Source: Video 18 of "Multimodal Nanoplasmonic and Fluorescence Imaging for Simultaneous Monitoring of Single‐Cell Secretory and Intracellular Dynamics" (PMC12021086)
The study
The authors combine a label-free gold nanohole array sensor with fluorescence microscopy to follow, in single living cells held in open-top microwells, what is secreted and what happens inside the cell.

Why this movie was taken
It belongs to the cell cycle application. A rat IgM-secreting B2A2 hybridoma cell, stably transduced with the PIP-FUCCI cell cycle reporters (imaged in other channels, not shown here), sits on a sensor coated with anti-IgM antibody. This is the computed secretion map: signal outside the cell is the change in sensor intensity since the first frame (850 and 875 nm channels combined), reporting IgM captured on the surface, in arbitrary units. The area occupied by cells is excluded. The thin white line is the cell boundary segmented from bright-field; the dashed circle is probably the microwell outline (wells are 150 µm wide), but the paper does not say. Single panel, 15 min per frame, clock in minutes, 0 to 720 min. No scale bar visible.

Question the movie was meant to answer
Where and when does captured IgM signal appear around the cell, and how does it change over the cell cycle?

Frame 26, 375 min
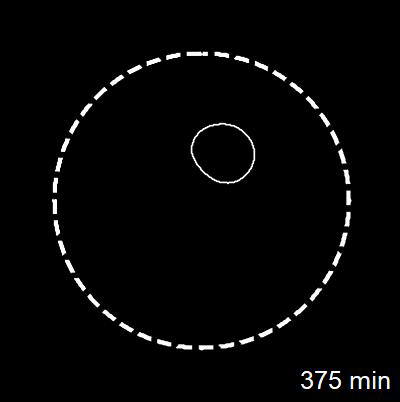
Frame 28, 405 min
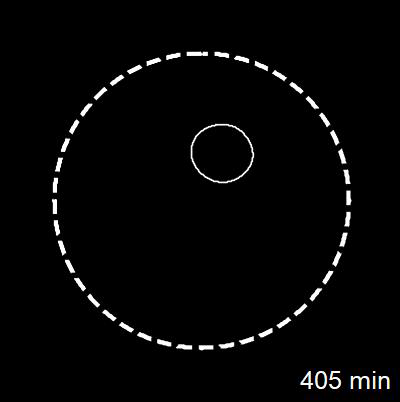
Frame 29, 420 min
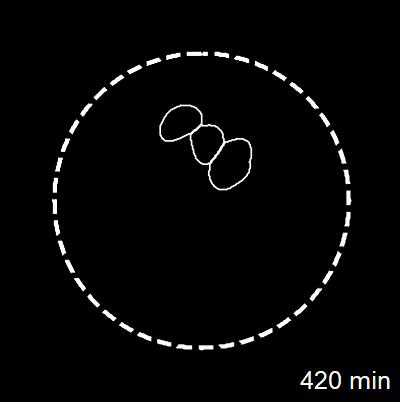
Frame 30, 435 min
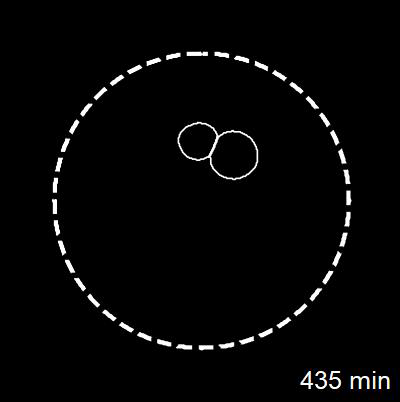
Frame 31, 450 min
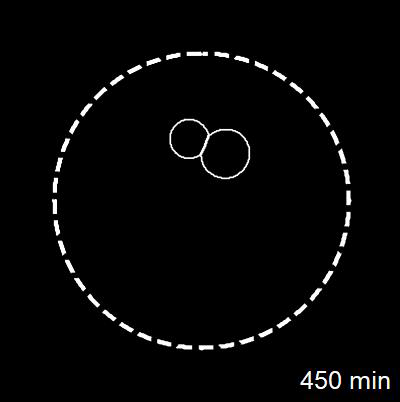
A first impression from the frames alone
One mitotic cell becomes three touching bodies, then only two, within 30 min. Seen: one outline at 405 min, three bodies pressed in a chain at 420 min, and two rounded unequal bodies at 435 min. The earlier notes say the bright-field companion shows the same three lobes, which argues against a pure outlining error. Inference: this could be a tripolar or double-furrow division in which one furrow relaxes, leaving a daughter with two nuclei or extra chromosomes. It could also be a large transient bleb, or cytoplasm pushed across an unsettled furrow by uneven cortical contraction at the poles, as is known from other dividing cells. Hybridomas arise by cell fusion and often have unstable genomes, so a multipolar spindle is plausible but unproven. Only one frame shows three bodies.

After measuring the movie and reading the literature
Dividing cell briefly shows three lobes, then two
In one film, a single antibody-making cell caught dividing appeared in one frame as three large lobes and one small body, and 15 minutes later had settled into two daughters, one about twice the volume of the other; why this happened was not tested.

What could not be tested comes first. No DNA, spindle or membrane label was imaged through this division, and frames are 15 min apart. The cause is therefore open. Everything below rests on one dividing cell (1 of 1) and one three-lobed frame.

What is seen. A B2A2 hybridoma cell, round at 405 min, is a chain of three lobes at 420 min and two round cells from 435 min. The outline is one mask pasted on each channel, so agreement between channels proves little. The bright-field film shows the lobes themselves, plus a small fourth body that the software missed. The plasmonic map shows that body too, in that frame only. Gem-mCherry drops about fivefold between 405 and 420 min, so this is after anaphase onset. The two cells then stay near 2:1 in estimated volume in 20 of 20 frames.

Where the middle lobe goes. Between 420 and 435 min, middle plus right matches the later right cell (0.89-1.11 across estimates), while giving the middle to the left misses by 1.50-1.69 fold. Two measurements speak against this. Apparent volume falls 28-47% from the round mother, so the method is only a rough guide. And the later left cell sits 9 px from the old middle lobe but 25 px from the old left one. I put 0.75 on the larger daughter.

Why. I lean to a two-pole division with an unstable cortex and a large passing lobe (0.5): a small bleb-like body is present, the middle lobe looks uniform, and recovery is fast. A three-way division with one failed furrow is close behind (0.35); near-equal left and middle lobes, 2:1 daughters and the reported death of one daughter fit it. Both daughters lost PIP-mVenus and regained Gem (Fig 4g,h), so both probably hold replicating DNA. Nuclei could not be counted, and the bright-field darkness test did not separate the lobes.

In print. The paper's text and Fig 4 present a plain division; the Fig 4f row for 7 h shows two bodies where the video at 420 min shows three. The nearest known result is PMC10602348, where three-pole anaphases end as two cells; PMC3382600 shows three-daughter divisions with re-fusion.

Value. A known kind of event, seen once in another cell type. Its use is a caution: this cell, shown as representative, divided unequally, so its curves after division come from daughters of different size.

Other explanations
(1) Tripolar or double-furrow division with one furrow failing, so the larger daughter gets two nuclei or extra DNA: about 0.35. For: three comparable lobes, left and middle nearly equal (183 and 164); lasting 2:1 daughter volume; mitosis about 60-90 min; the paper says one daughter later died (which one is not stated); 3->3->2 divisions are documented (PMC10602348). Against: linear chain; no DNA or pole marker; later Gem in the larger daughter looks like one bright region, although nuclei could not be resolved; both daughters enter S phase together. 
(2) Middle lobe retracts into the left daughter (a question of destination, compatible with either cause): about 0.2. For: later left cell sits on the old middle position (9 px against 25 px). Against: volumes are off by 1.50-1.69 fold for left and 0.62-0.75 for right. 
(3) Segmentation error alone: under 0.03; bright-field shows the lobes. 
(4) Apoptotic blebbing or another disturbance at this moment: about 0.1. For: a small detached-looking body, later death of one daughter. Against: both daughters round up, grow and re-enter S phase during the film.

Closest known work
Nearest: PMC10602348 (opened in passages): three-pole anaphases ending as two daughters through spindle focusing or partial cytokinesis failure; about 37% of tripolar divisions give three cells. Same count sequence if ours is tripolar, which is untested; theirs has labelled DNA in drug-treated or Plk4-overexpressing lines. 
PMC3382600 (opened): confined HeLa cells make three or more daughters, some re-fusing, some unequal. Differs in compression and cell type. 
PMC4274116 (opened): lymphoid and fibroblast divisions average about 10% mass asymmetry, and mass can shift between daughters. Ours is about 2:1 in estimated volume. 
PMC5230765 (opened): unstable, oscillating furrows with mutant anillin, ending in failed cytokinesis. 
PMC2719800 and PMC6721694: abstracts only. 
Left as new: only that this shape sequence is seen once in a B2A2 hybridoma; my two searches naming hybridomas found no direct report.

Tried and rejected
Outline agreement across videos as proof: rejected, one copied mask. Darkest-percentile bright-field as a chromatin test: does not separate middle from left lobe. Gem peak count for nuclei: 1-3 peaks flicker in dim compressed images, unusable; the smaller daughter's late Gem is nearly uniform (CV 0.08-0.15) against 0.17-0.25 in the larger, which neither counts nuclei nor shows one clearly in the small cell. Raw area: 26% larger at 420 than 435 min, so not conserved. Volume: consistent between 420 and 435 min but drops 28-47% from the mother, so only a relative guide. Position: points to the left daughter, against my reading.

